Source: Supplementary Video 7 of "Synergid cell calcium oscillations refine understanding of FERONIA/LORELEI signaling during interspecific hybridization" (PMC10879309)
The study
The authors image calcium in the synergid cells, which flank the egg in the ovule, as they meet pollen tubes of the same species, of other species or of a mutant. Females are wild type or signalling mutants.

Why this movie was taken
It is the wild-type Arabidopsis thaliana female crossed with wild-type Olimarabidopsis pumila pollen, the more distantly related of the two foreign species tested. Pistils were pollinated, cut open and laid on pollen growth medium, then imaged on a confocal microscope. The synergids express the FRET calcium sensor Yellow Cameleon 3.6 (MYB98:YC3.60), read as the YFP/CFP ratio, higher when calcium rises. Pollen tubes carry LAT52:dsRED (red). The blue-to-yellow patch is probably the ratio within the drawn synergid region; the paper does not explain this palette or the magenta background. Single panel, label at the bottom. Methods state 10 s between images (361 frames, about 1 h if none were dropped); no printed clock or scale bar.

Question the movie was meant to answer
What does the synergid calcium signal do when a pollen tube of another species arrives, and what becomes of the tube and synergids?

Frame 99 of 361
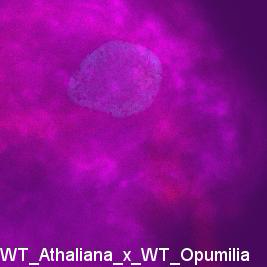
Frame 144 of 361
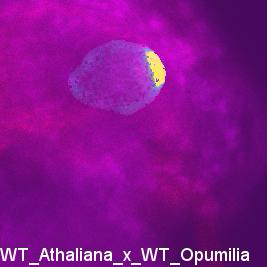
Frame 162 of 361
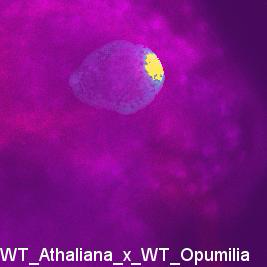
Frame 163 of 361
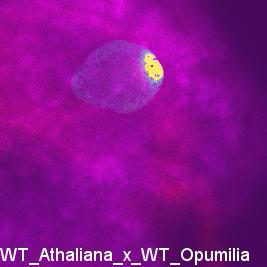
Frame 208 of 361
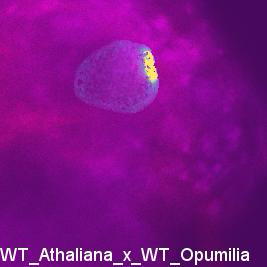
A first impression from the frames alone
A second dsRED-like band strengthens beyond the synergids while the entering tube fades. Seen: a faint diffuse reddish band appears beside the far flank of the synergid region, is clearer by about frames 186-227, and persists to the end, when it runs toward the synergids. Meanwhile dsRED along the entry path becomes barely traceable. Known: tubes of related species often fail to burst and keep growing inside the embryo sac. Inference: this could be O. pumila tube cytoplasm that has moved past the synergids at another depth, which would link the fading shank, the patch in the notch and this band as one advancing tube. A second tube, slow focus drift or tissue background could look the same, and no advancing front is visible.

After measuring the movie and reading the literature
Red band was there before the tube faded
In this one movie a faint red band beyond the egg-side (synergid) cells is present from the first frames and brightens in place, while much of its apparent reddening comes from fading of overlying magenta; no pollen tube is seen growing into it, though its identity and the cause of its modest real brightening are unknown.

What could not be tested comes first: with no z-stack, raw dsRED or wall stain, neither the identity of the band nor the cause of its modest brightening can be shown. The count is one band in one movie.

Foreign tubes that are not told to burst often keep growing in the embryo sac, so the first reader's idea is reasonable. In this composite, magenta adds equally to red and blue, so I subtracted blue from red. Control tissue at lower left stays near 3 while its magenta falls four-fold. The shank fades from 81 to 17 by frame 99 and to 8 at the end. The band is real: 23 at the start, about 45 near frame 186, 35 at the end.

Seen against arrival of the visible tube: the band is already there when the shank is brightest, and the frame-8 pattern matches frame 200 (correlation 0.94). It brightens in place, with the upper-left tissue, then declines. The profile between band and entry path keeps a low gap, and the notch patch stays on the entry side. Columns at the field edge tend to rise first, but ten columns give only p = 0.07. No front was found; that test caught Video 1's abrupt event near frame 281 but failed to give a usable control in Video 10, so slow, deep growth is not excluded.

Much of the visible reddening is loss of magenta, 107 to 31 in the band. A real rise of about 1.8-fold remains. Tissue shifts about 5 pixels and left texture blurs as right texture sharpens, so I infer tilt or refocusing. Against that, lower-left tissue blurs as well without any red rise, and the band's red contrast grows while its magenta contrast shrinks. A second tube below focus remains open.

Also against my reading: the left gains about a third of the red the path loses, and the whole-field total drops only about 15%. The tissue-wide rise is particular to this movie: 16 of 115 tiles, against 2 of 143, 2 of 132, 4 of 139 and 5 of 84 in Videos 1, 8, 9 and 10. None of five opened movies has the same far-side band.

From about frame 333, red beside the synergid's far end rises from 18 to 33 as that end turns yellow and shrinks. The authors' macro subtracts pollen signal there, so its cause is untested.

The paper neither mentions nor plots the band; all five figures were opened. Verdict: a band present from the start, with an appearance exaggerated by the display; low interest.

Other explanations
1. The visible O. pumila tube advancing past the synergids into the band: ~8%. For: X sums fall 436 to 159 (thousand) along the path and rise 191 to 278 at left by f8-f200 (about a third of the loss); tubes did not burst in 10 of 10 crosses. Against: band present before the fade; no moving front in kymographs; half-rise tends to be earlier at the field edge (f41-54, x2-14) than inward (f55-72, x32-56), rho 0.59, p = 0.07 over ten columns, so suggestive only but the wrong way for an advance from the synergid; a low gap (X 12-16, x~110-135) separates band and entry path at all times sampled; the notch patch stays beside the entry side (X 51 to 46, f301-358). A slow, deep tube could escape these tests.
Control for the front test: with synergid pixels excluded, Video 1's far-side red event is detected (jump 182 at f281, median 16), against 14 in the band box here. Video 10 did NOT serve as a control: its whole-frame jump at f306 disappeared on exclusion (maximum 59 at f6, median 25). The valid positive control is 1 of 2 and tests an abrupt event, not slow growth.
2. A second tube lying below focus, entering from the left: ~20%, overlapping the favoured reading. For: runs off the edge, tends to rise from the edge. Against: no tip, early magenta contrast.
3. Late red at the synergid's far end (f333-357): a separate real pixel change, cause untested. ROI shrinkage, pollen-signal subtraction, collapse or discharge all fit.

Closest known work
Nearest: PMC4792959 (ARTUMES; opened): A. lyrata tubes continue growing inside A. thaliana embryo sacs, traced by callose staining. Same: foreign tube not arrested. Differs: fixed tissue, another species, tube actually traced. Nothing new is left from the present movie beyond an unidentified red band.
PMC3836714 (opened): ~60% of myb triple-mutant tubes overgrow at 48 h; fixed.
PMC9909283 (opened): coiling tubes in lre ovules.
PMC11169409 (opened): all ten wild-type second-tube events began within 45 min of the first; rare (0.3 ovules per pistil).
PMC10879309: source, opened.

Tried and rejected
Colour-mixing error as sole cause: rejected, lower-left X stays flat. Clipping: none at left. General bleaching effect: rejected by the control-movie tiles. Advancing front: not found, but only abrupt events were shown to be detectable. Video 10 as a positive control: withdrawn. Band-shank increment correlation (-0.57): two monotonic trends, not evidence of transfer. Edge-first rise: suggestive only (p = 0.07). All values come from compressed 8-bit composites, not raw counts.

